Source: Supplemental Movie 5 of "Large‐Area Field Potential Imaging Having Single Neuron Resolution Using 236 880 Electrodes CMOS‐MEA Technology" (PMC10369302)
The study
The authors use a chip densely packed with microelectrodes to record extracellular voltage from mouse brain slices, human iPS cell-derived cortical neurons, rat dorsal root ganglion (DRG) sensory neurons and human brain organoids.

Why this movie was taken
The text cites it for recordings of spontaneous axonal conduction in DRG neurons, dissociated from adult Wistar rats and cultured on the chip. It is an electrical map, not a microscope image: no cells are visible and there is no dye. Single panel. Each small square is probably one electrode (11.22 µm wide, 0.25 µm gap), and the axes probably count electrodes (about 150 by 100, so roughly 1.7 by 1.1 mm). Colour is voltage, green near 0, yellow to red positive, cyan to blue negative; the bar runs from -150 to 150, probably µV. The printed clock runs from 0.00 to 4.00 ms over 141 frames, about 0.03 ms per frame. No drug is mentioned; culture age and whether this is a single event or an average are not stated.

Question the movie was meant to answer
Does a voltage signal appear among the electrodes in these 4 ms, and if so where, when, and how does it change over time?

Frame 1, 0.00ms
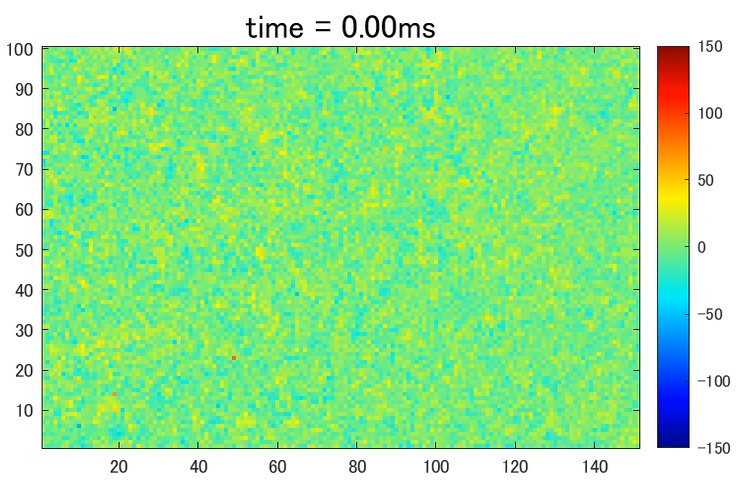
Adult rat DRG neurons, dissociated from the ganglion, are lying on the chip and have probably regrown long axons across it. In the body, each of these sensory neurons carries touch, temperature or pain signals along a single axon that splits into a peripheral and a central branch. Voltage-gated sodium channels open in turn along the membrane. Where sodium rushes in, the fluid outside goes briefly negative; where local current leaves the membrane just ahead of or behind that site, it goes weakly positive. A travelling spike should therefore look like a moving negative patch with positive flanks. Thin cultured axons without myelin typically conduct at a few tenths of a metre per second, up to about 1 m/s, so 4 ms is enough to follow a spike over roughly a millimetre. With no stimulus mentioned, the recording asks whether a neuron fires on its own and what route the spike takes.

At 0.00 ms no axon is detectably conducting. Voltages scatter around zero, mostly within a few tens of the scale's units, with no connected track or negative focus. One or two lone strongly positive electrodes are probably noisy sites, since a cell's field should spread to neighbours. Silent axons are invisible here, so their layout is still unknown.

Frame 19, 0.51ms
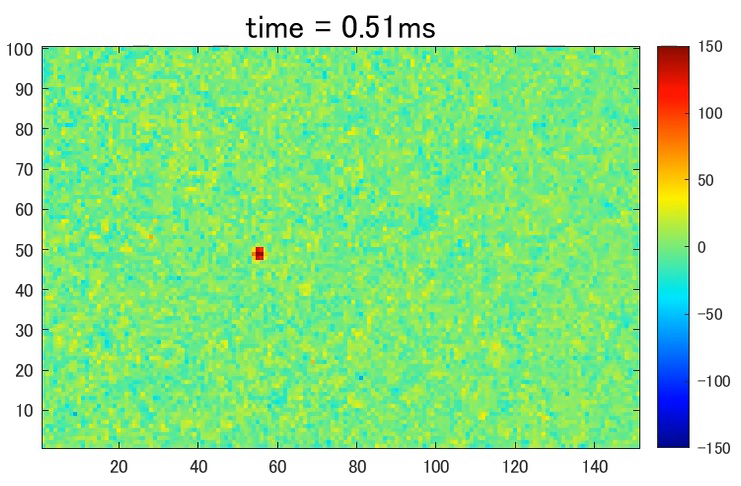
A patch of membrane, probably one DRG cell body or the first stretch of its axon, has begun to push current outward into the fluid over the chip. Between 0.17 and 0.26 ms a positive focus rises from the noise. It reaches the 150 limit of the scale by about 0.29 ms and stays pinned there, so its true peak is unknown; by 0.51 ms it has only narrowed slightly. Its strong core covers about two by three adjacent electrodes, roughly 23 by 34 µm, which fits a DRG soma and is too extended for a single noisy site.

The focus stays put for 0.25 ms, whereas a spike at 0.3 m/s would cover about 75 µm, so this is not yet visible conduction. The likeliest source is capacitive current as the membrane depolarizes, driven by sodium entry nearby or within a cell pressed tightly to the chip. No negative sodium sink is visible, so where the spike started is unknown. This signal is far stronger than the weak positive flanks I predicted.

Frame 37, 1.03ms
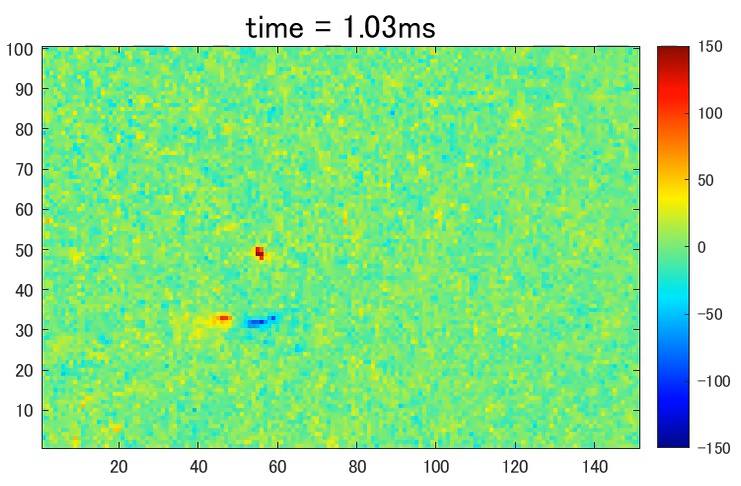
The DRG neuron has fired, and the spike is travelling down its axon. Its presumed soma flips from positive, through near zero at 0.60 ms, to beyond -150 by 0.63 ms, probably as sodium channels open en masse. The axon beside it becomes a strong sink about one frame later, at 0.66 ms, so the spike appears to leave from here, though an unseen start elsewhere remains possible.

By 0.80 ms the soma is strongly positive again and stays so, consistent with potassium efflux repolarizing it plus current returning to the axonal sink.

The axon bends twice, hooking back to pass about 200 µm from the soma. The sodium sink covers roughly 270 µm of it between 0.77 and 1.03 ms, about 1 m/s, near the top of the range I gave. A positive patch leads by about 100 µm, marking membrane that local current is charging; the sink reaches each such spot about 0.1 ms later. Only one front is visible, so no branch point is evident yet.

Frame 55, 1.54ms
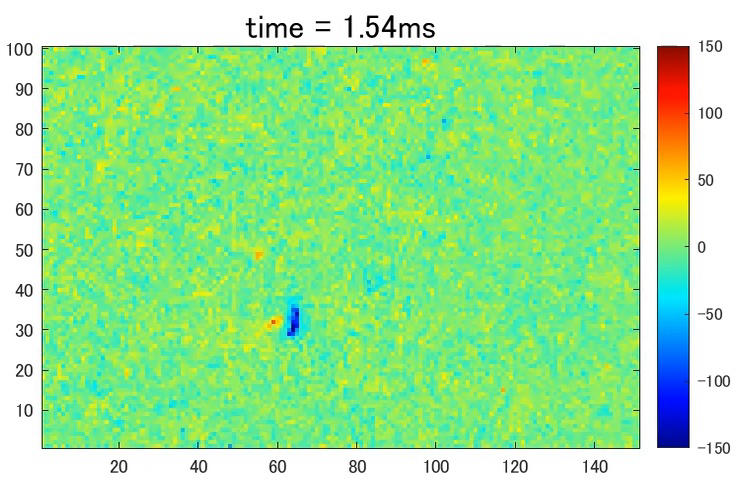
The DRG axon makes a hairpin turn, and the spike follows it round instead of stopping. The sodium sink reaches the turn by 1.20 ms, rounds it, and heads back along a nearly parallel stretch roughly 70 µm away, reaching a steep bend by 1.54 ms. It covers about 170 µm before the turn and 260 µm after 1.29 ms, both near 1 m/s, so conduction is steady on either side.

The sink falls from about -150 to roughly -60 as it enters the turn, recovers briefly to about -135 at the far corner at 1.26 ms, weakens to about -50 to -70 on the return, then exceeds -100 across about 80 µm at the bend. Those recoveries argue against a failing spike. Opposite currents probably cancel where the hairpin is tight, and the axon may lie closer to the chip at the corner and the bend. The positive patch at the bend at 1.37 ms again precedes the sink. The small positive spot now beside it could be the next stretch charging or repolarization behind.

The soma's positivity fades unevenly, probably as its repolarizing current subsides. Still no branch shows.

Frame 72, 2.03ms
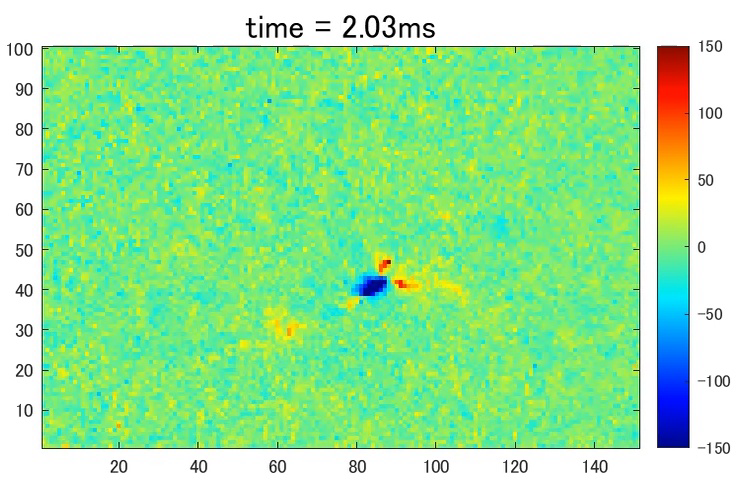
The spike has reached what is probably a fork in the DRG axon, and local current is already charging both arms. The leading positive patch spreads into a Y at 1.94 ms. By 2.03 ms an intense sodium sink sits at the junction, with a separate positive focus on each arm. One axon folding sharply there is possible, but the arms charging together favours a branch. No sink has yet entered either arm.

Before this, the axon looped tightly and crossed close to its own path: electrodes at the earlier bend carry a sink at 1.51 ms and again at 1.77 ms, too soon for one membrane to fire twice, so two stretches probably lie there. The sink weakened within the loop at 1.71 ms and recovered by 1.74 ms, again fitting local cancellation. The positive spot at 1.54 ms was the next stretch charging, since the sink occupied it at 1.63 ms.

The sink then ran about 280 µm at roughly 1.1 m/s. The junction turned weakly positive almost 300 µm ahead of it, perhaps because the extra membrane there draws more current. Weak positivity now trails at the loop, probably repolarization. In living DRG, spikes can fail at axon branches [PMC9847955], so each arm needs watching.

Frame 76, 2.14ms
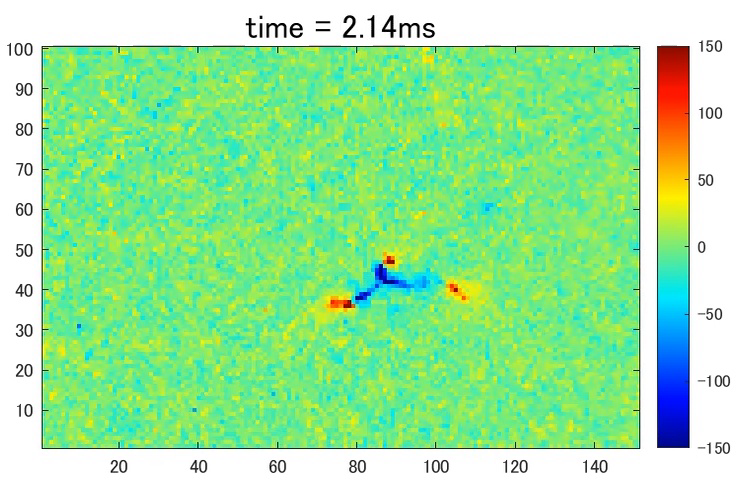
The spike is invading both arms of the DRG axon, which makes a true branch much more likely than one folded axon. By 2.09 ms the sodium sink has extended a short way into both arms while still occupying the parent, so one action potential is becoming two.

The arms are not matched. On the longer visible arm, the positive patch beside the fork becomes sink by 2.09 ms. The sink's edge then reaches roughly 130 µm out by 2.14 ms, at about 1 m/s or slightly faster, though only about -50 at its tip, with a positive patch ahead. On the other arm the sink advances only about 30 to 40 µm, and the strong positive focus has barely moved since 2.03 ms. That membrane is still being charged without visibly firing, perhaps because the arm is thin, turns off the chip or is near block. A delay is clear; failure is not.

Behind the fork, a third strong positive patch rises to about 150 beside the parent's last stretch. The parent's trailing positivity has so far been weak, around 60 at most, so simple repolarization explains this poorly. A third process running back alongside the parent may be charging here.

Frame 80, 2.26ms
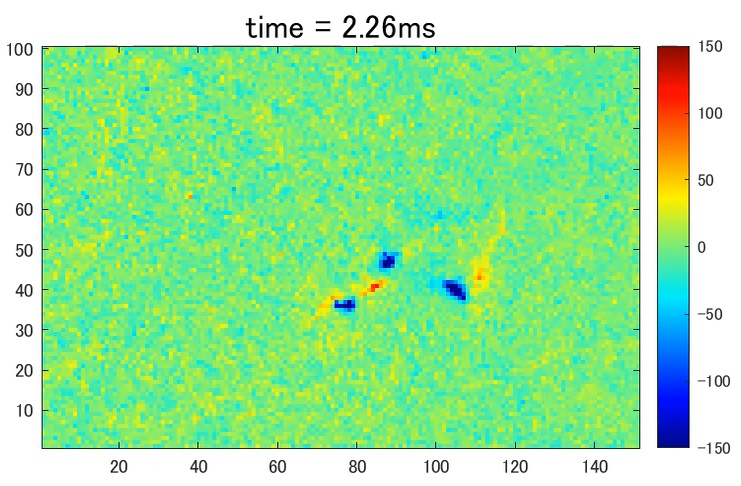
The spike gets past the fork and has become three separate sodium sinks, each moving away from the junction. All three strongly positive patches seen at 2.14 ms have turned strongly negative by 2.26 ms, so the arm that looked held up has fired, which argues against block at the fork.

The patch behind the fork was therefore charging membrane. Its sink, beyond -150, now lies on or within an electrode or two of where the parent fired about 0.3 ms earlier. Parent membrane should still be refractory, so a third process, which I will call the opposite arm, probably doubles back and hugs the parent's last 100 µm.

The longest arm conducts at about 0.8 m/s, and its weak front strengthens from about -50 to beyond -150. The opposite arm manages roughly 0.5 m/s. The short arm advances only about 30 µm, perhaps because it is thin or lifts off the chip. Fresh positivity beside the fork, behind the opposite arm's sink, is better evidence of repolarization. Weak positivity extends about 200 µm ahead of the longest arm, probably marking its next stretch.

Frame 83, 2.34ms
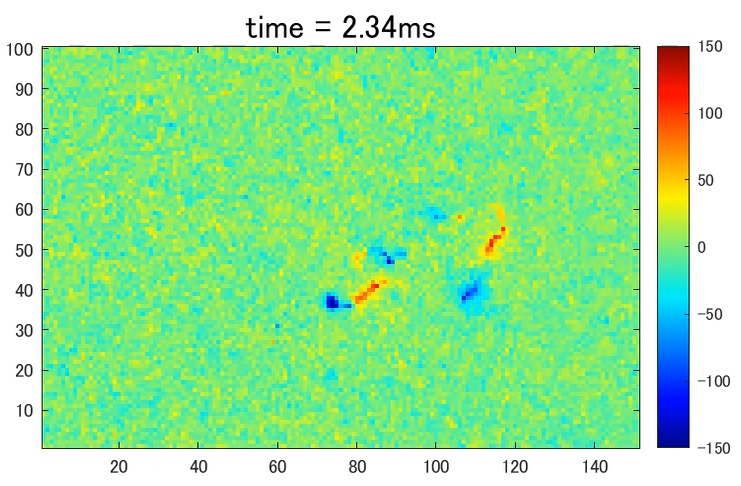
The short arm of the DRG axon has reached what looks like a second fork, where its spike is probably dividing again. Its compact sodium sink opens into a small Y by 2.31 ms, with a weaker sink on each prong. One prong was faintly positive at 2.26 ms, so it charged before firing; a new positive patch about 45 µm beyond the other suggests its next stretch is charging. This makes branching load a better explanation for this arm's delay than my guess of thinness or lifting off the chip.

The opposite arm's sink moves on about 35 µm, near 0.4 m/s. Positivity lengthens behind it over membrane that has just fired, strengthening the case for repolarization.

The longest arm is entering a bend. Its sink broadens and falls from beyond -150 to roughly -80, while charging ahead strengthens beyond 100 and shifts up the next stretch. As at earlier turns, weakening alone does not mean block.

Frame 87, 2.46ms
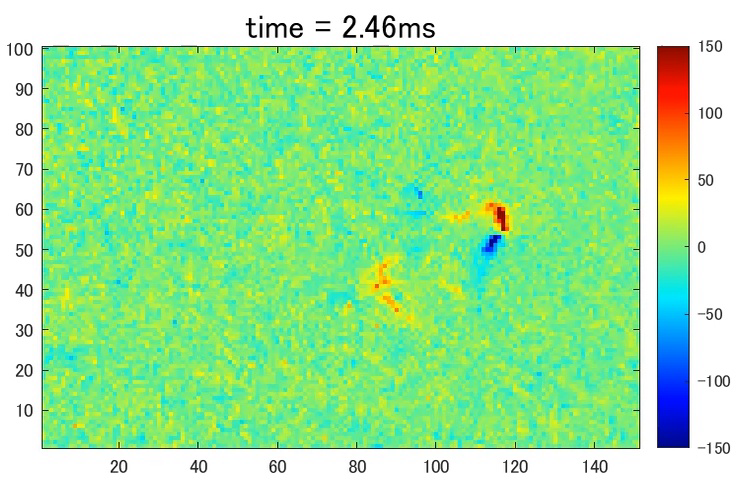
The DRG spike has cleared the bend on its longest arm while its other two fronts fade. The longest arm's sodium sink runs thin, at about -50 through 2.40 ms, then exceeds -150 by 2.46 ms, advancing at roughly 1 m/s or slightly more. Positivity beyond 150 ahead shows strong local current charging the next stretch, so the earlier weakening was not block.

The opposite arm's sink decays with no charging beyond it, edging about 25 µm back toward the fork by 2.43 ms, so the axon may turn there, end, or leave the chip. The short arm's Y-shaped sink shrinks to a trace of about -20 that drifts outward along one prong; the patch beyond the other fades without firing, so my second fork is less secure.

Positivity spreads across the first fork, fitting repolarization where membrane has fired. One limb running off from it has carried no sink, so it is probably charging.

A faint moving negative patch beyond the longest arm is probably not another spike. It crossed the stretch now charging at about 2.03 ms, and the fork and short arm were also faintly negative about 0.5 ms before firing. A fixed lead like that suggests signal filtering or averaging.

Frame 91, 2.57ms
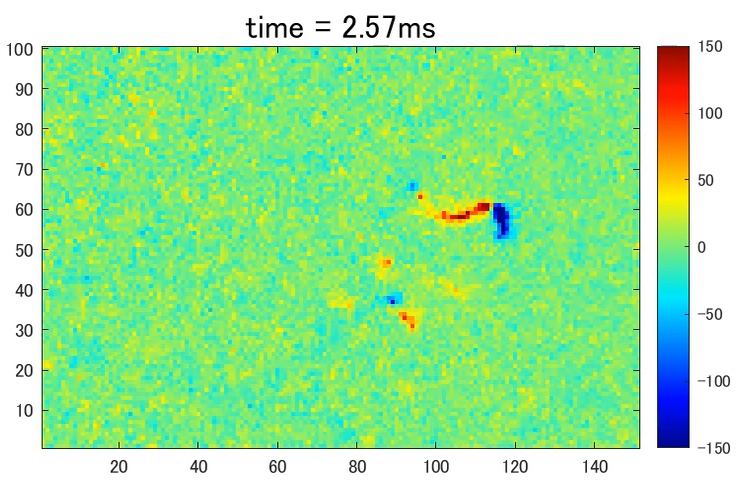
The DRG spike rounds another bend on its longest arm while a fresh sodium sink appears near the first fork. On the longest arm, membrane that was strongly positive at 2.46 ms is now sink beyond -150. The front covers roughly 90 µm, near 0.8 m/s, without the dimming seen at earlier bends. Positivity beyond the bend lengthens to about 180 µm and strengthens, marking the next stretch being charged.

Near the fork, a weak sink emerges at 2.51 ms and exceeds -100 at its core by 2.57 ms, with a positive patch ahead of it. It takes over the limb that was charging at 2.46 ms. The sink emerges about 100 µm from where the opposite arm's sink was fading at 2.43 ms, on the side toward the fork. One spike doubling back at about 1 m/s would cover that gap in the time available, but no clear sink bridges it. A late-firing branch of the fork or another fine axon remains possible.

The faint forerunner keeps its lead of about 0.5 ms: the bend it marked at 2.03 ms fires at 2.54 ms. That argues further against a separate spike, and the positive spot beside it is probably the longest arm's next stretch charging.

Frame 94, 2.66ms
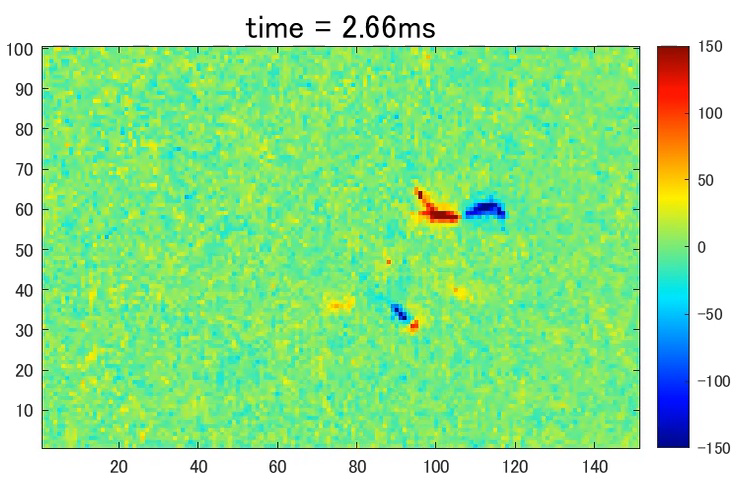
The DRG spike continues along its longest arm and is charging what may be another branch point. The sodium sink has rounded the bend and advanced about 80 µm at roughly 0.9 m/s, taking over membrane that was strongly positive at 2.57 ms. Ahead of it, charging strengthens up an angled limb, while a weaker prong runs nearly straight on. No sink has entered either, so a fork is only a possibility.

The angled limb now joins the positive spot seen apart from it at 2.57 ms, while the faint forerunner beyond fades into the noise. One continuous axon charging along its length explains this without a second spike.

Near the first fork, the late spike is truly travelling: its sink deepens to about -150 and shifts roughly 40 to 50 µm, about 0.5 m/s, replacing positive membrane. The strong positivity ahead shortens to about 20 µm.

Weak positive patches elsewhere stay put without becoming sinks, which fits lingering repolarization.

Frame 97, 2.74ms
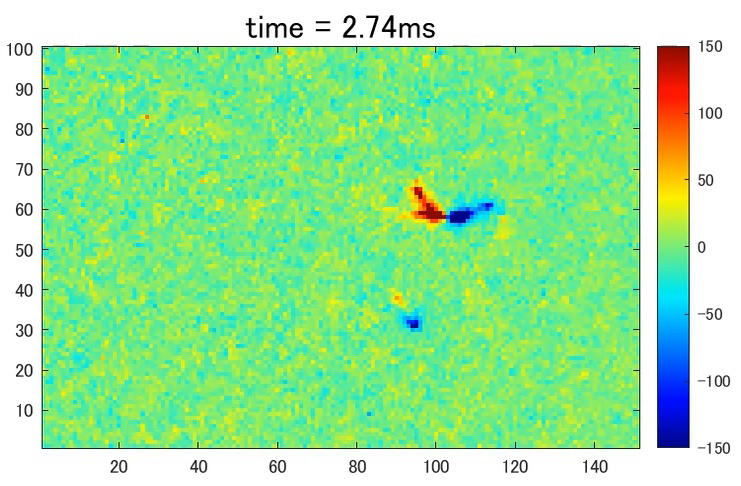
The DRG spike on the longest arm is closing on the possible branch point, where its local current is charging both prongs but has fired neither. The sodium sink's front advances about 55 µm, roughly 0.65 m/s against about 0.9 before; one electrode of error is over 0.1 m/s, so the slowing is tentative, but extra membrane to charge at a fork would produce it. The sink's core deepens and thickens just short of the junction while its tail fades. Charging strengthens along the angled limb, and the straighter prong stays weaker, perhaps a thinner axon. This resembles the first fork just before both arms fired. Weak positivity now trails at the last bend, fitting repolarization.

The late spike moves about 40 µm, near 0.5 m/s, onto the membrane that was charging ahead of it. A new positive patch rises about 80 µm back, beside its earlier track; it could be repolarization, or an unfired stretch beginning to charge. No charging is visible straight ahead, so the spike may be turning, nearing an ending, failing or leaving the chip's reach. The older stationary positive patches have faded, as repolarizing currents should.

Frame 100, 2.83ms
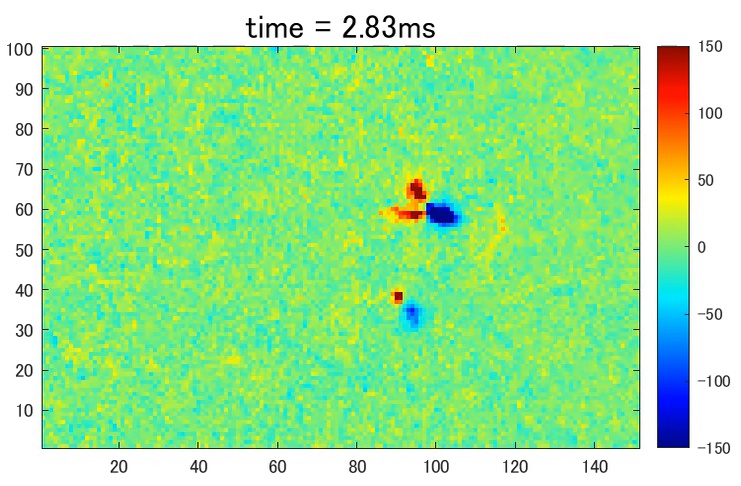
The DRG spike has reached the branch point on its longest arm and seems about to divide. The sodium sink advances roughly 55 µm, again near 0.65 m/s, so the slowing persists. It takes over the junction membrane that was strongly positive at 2.74 ms, splitting the positivity into separate patches on the two prongs. The straighter prong now charges more strongly, to about 150 near its base, and further out. Two arms charging from one sink makes a true fork more likely, though neither has clearly fired. The sink is broad and intense, perhaps because it draws current from both arms. Weak positivity lengthens to over 100 µm around the last bend, again fitting repolarization.

The late spike's sink reverses, shifting about 30 µm back toward the positive patch beside its earlier track, which rises from about 60 to beyond 150 without moving. Repolarization should not grow this strong, so the patch is better explained as membrane charging ahead after a sharp turn. The sink weakens to about -100, perhaps through local cancellation, so failure remains possible.

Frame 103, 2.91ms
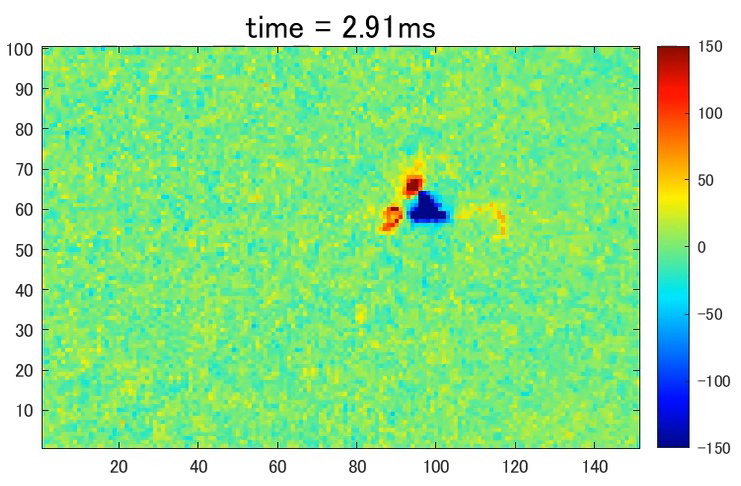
The DRG spike is dividing at the longest arm's fork, and sodium entry now reaches the base of both prongs. The sink changes from an oval into a triangle beyond -150, advancing about 45 µm into the straighter prong and 35 µm into the angled limb, roughly 0.5 and 0.4 m/s. This supports a true fork and continued slowing as one spike charges extra membrane. The straighter prong's positivity moves outward and curves into a small hook, perhaps a bend or further branching. The angled limb's barely moves, so its firing is only beginning. Behind, repolarization probably spreads along about 200 µm of the parent, up to the sink's tail.

The late spike has faded. Its sink and the positive spot shrink together after 2.86 ms, as two ends of one current loop would, and by 2.91 ms the spot has dropped to slightly below zero without a clear sink. Conduction failure or a passive ending now seems likelier, but weak firing at the spot or a faint positive patch about 110 µm away leaves continuation possible.

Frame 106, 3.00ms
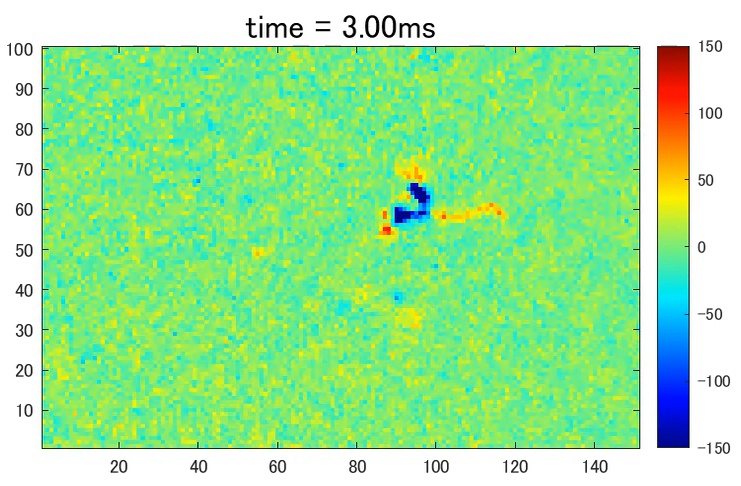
The DRG spike has split at the longest arm's fork. The triangular sodium sink first thins into an angle, then becomes two foci, each beyond -150, joined by weaker sink at the junction. Both prongs have fired, confirming the fork about as well as this map can.

The fronts remain slow. The straighter prong's sink advances about 45 µm, mostly before 2.97 ms, then pauses at the hook. Charging there separates into two spots, the farther one stronger, consistent with a turn or another branch. The angled limb's sink moves only about 25 µm into previously positive membrane. Charging ahead falls from beyond 150 to about 70 and spreads, so the current may be reaching finer branches; block is not excluded. Positivity behind now follows the sink along about 200 µm of parent, strengthening the repolarization reading.

The spot the late spike had charged turns weakly negative, to about -65 on an electrode or two from 2.94 ms, and stays put. That last membrane may have fired weakly, but nothing carries on: the faint patch farther off fades without becoming a sink.

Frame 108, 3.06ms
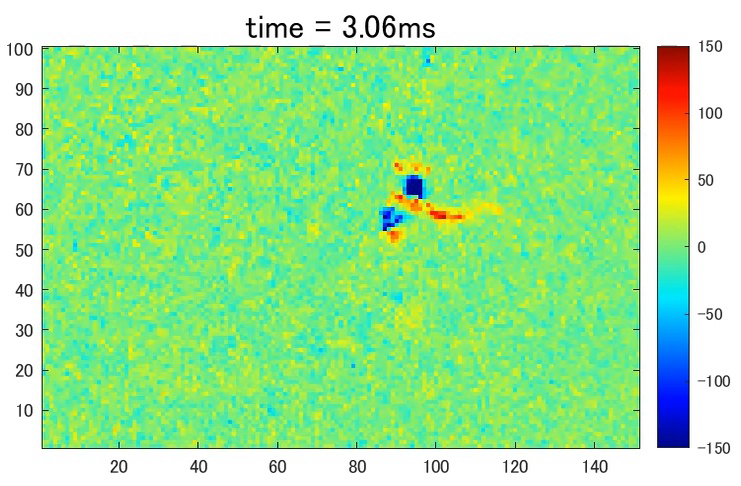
The DRG axon's fork is repolarizing while its two daughter spikes move off separately. Weak sink still joined them at 3.00 ms, but by 3.06 ms the junction has turned positive, and the parent's positivity strengthens to above 100. Potassium efflux and return current to both sinks probably combine here, overlapping between the prongs.

The straighter prong is no longer paused. Its sink advances about 35 µm, near 0.6 m/s, and takes over the nearer charging spot and part of the farther one at the hook. Its strongest core shrinks from about eleven electrodes to five, though a few stay beyond -150, and it becomes Y-shaped, which fits a tight turn or small fork; charging just beyond suggests it is still conducting.

The angled limb's sink gathers into a compact focus of about 45 by 55 µm, still beyond -150, with its front advancing only about 25 µm. Charging ahead thins into separate spots across roughly 90 µm, slightly favouring finer branches, though none has fired and block remains possible.

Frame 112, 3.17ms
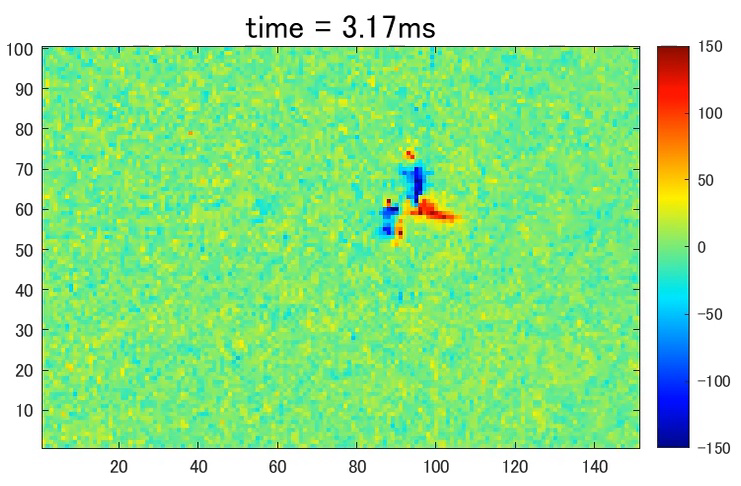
Both daughter spikes have slowed sharply, while repolarization of the DRG axon closes in on the fork behind them. The parent's positivity disappears along roughly its far 100 µm but strengthens toward 150 near the junction, as expected when membrane that fired earlier recovers first and the fork still supplies return current.

The angled limb's sodium sink gains only about 20 µm, near 0.2 m/s. Its block beyond -150 holds until 3.14 ms, then thins into a weaker stem with a broader far end. The scattered charging spots dwindle to one, above 100 and about 40 µm ahead. One route may still be charging, while the side routes show no clear firing; a load-heavy branch point or incipient block would fit.

The straighter prong's sink also creeps about 20 µm. Its Y loses the inner arm by 3.09 ms, and positivity later lies alongside the sink rather than squarely ahead. That weakens the small-fork idea and favours a tight turn, although this positivity could be either charging or repolarization.

